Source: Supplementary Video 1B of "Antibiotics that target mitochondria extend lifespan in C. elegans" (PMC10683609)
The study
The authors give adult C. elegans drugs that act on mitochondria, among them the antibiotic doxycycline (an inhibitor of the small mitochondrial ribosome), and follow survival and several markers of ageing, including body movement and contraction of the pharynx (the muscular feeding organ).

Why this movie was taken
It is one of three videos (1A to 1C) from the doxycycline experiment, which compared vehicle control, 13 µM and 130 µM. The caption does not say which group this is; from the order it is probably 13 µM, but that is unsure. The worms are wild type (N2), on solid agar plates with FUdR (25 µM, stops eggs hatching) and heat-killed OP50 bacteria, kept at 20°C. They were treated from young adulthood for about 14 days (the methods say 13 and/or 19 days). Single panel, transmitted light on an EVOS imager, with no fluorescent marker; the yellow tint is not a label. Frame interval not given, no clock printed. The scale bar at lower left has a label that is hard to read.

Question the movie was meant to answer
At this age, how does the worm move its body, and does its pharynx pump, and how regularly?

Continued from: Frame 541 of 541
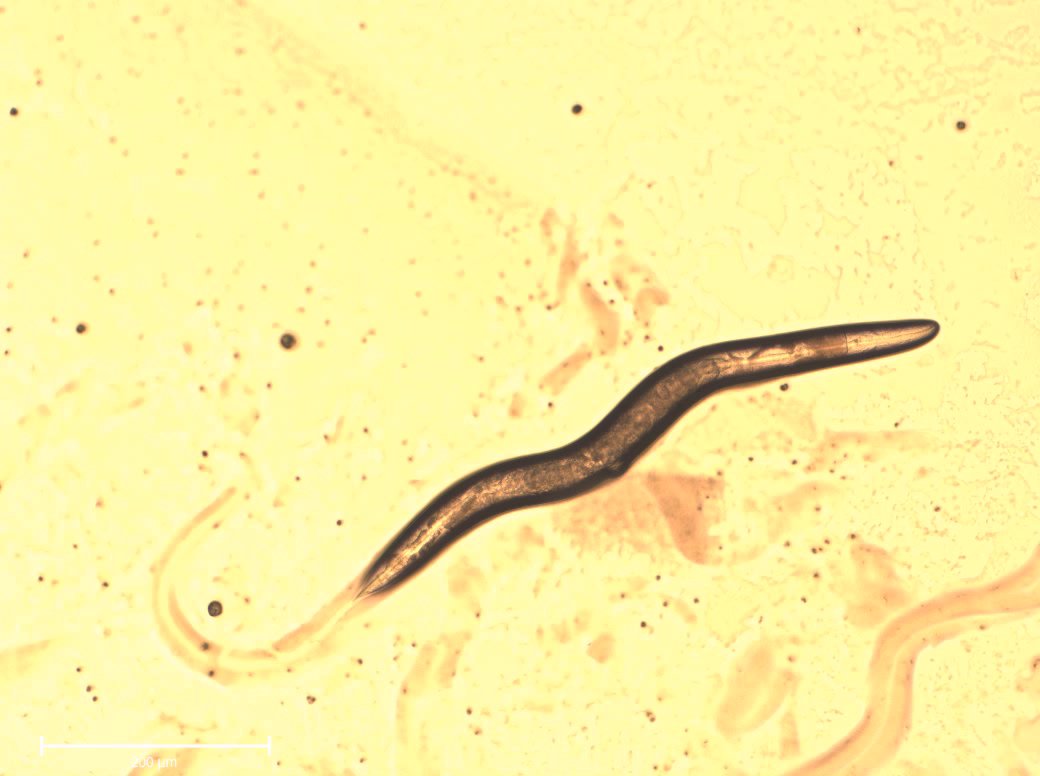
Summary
This aged worm bends its head from side to side, pumps its pharynx, and hardly crawls. The opposing head muscles probably shorten and relax in turn. From a ventral hook that is deepest near frame 8, dorsal peaks follow near frames 47, 121, 183, 221, 278, 379, 417 and 514. The first cycles take about 60–70 frames, but repeated same-side bends (frames 199–241, 319–381 and 381–449) and a hesitation (449–517) make the later rhythm irregular.

The trunk advances in two episodes, about 2% of body length in frames 6–50 and slightly more in frames 170–225, and then stops. Its bends stay fixed on the agar, so the worm threads through its own curves, probably driven by body-wall muscle. Both episodes accompany the two deepest head bends, whose crests travel past the pharynx–intestine junction into the neck. Shallower bends fade at the junction and move nothing.

The probable grinder, just ahead of that junction, makes about 50 brief rearward strokes. There are none in frames 1–13. From about frame 80 to 355 they come every 8 frames on average. After that they come about every 15 frames, with gaps of up to 30.

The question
The movie answers both parts. Body movement: the head bends strongly both ways (frames 8, 183 and 278), irregularly over time, while the trunk advances about 4.5% of body length by frame 225 and not detectably afterwards. A posture-holding, barely crawling worm is therefore not paralysed.

Pumping: the pharynx pumps. Each stroke lasts two to four frames, shifts and lengthens the grinder while the junction stays almost in place, and on average coincides with a brief darkening along the front bulb. In healthy worms, corpus and terminal bulb contract almost together (PMC4791602) and muscle contraction rotates the grinder (PMC7239488), so these are probably true pumps. Their spacing is uneven, especially late. With no printed clock, rates per second are unknown, and food intake is not shown.

In video 1A, presumably the control, the grinder makes no visible stroke over the first 199 frames while that worm crawls; in 1C it strokes in bouts. With one worm per video and uncertain groups, this is no evidence of a drug effect.

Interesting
First, head bending drives crawling only sometimes. Bend depth may decide whether a bend crosses into the neck, or a separate locomotion command may produce both. Two episodes are too few to tell. Touching the tail would show whether full waves can be evoked, and calcium imaging of head and trunk muscle would locate where drive is lost.

Second, pumping slows and grows irregular late, when the grinder also rests further forward for longer. Satiety, a tiring muscle or changed nerve input could each explain this, and a slight roll of the head could affect the resting position. I am sure of the strokes, but not of the cause. Electrical recordings from the pharynx, with longer films of many worms, would separate these.

Third, the head circuit sometimes repeats a bend on one side before the other takes over. This could be flexible searching or noisy motor signalling. I am fairly sure of the repeats, but not that they reflect age. Young and old worms with calcium imaging of SMD and RMD neurons would test this.

Fourth, pale, irregular spaces lie behind the darker front of the intestine. They might be body cavity around a shrunken intestine, or gonad or gut lumen; I am unsure which. High-magnification DIC with labelled intestinal membranes would help to identify them.

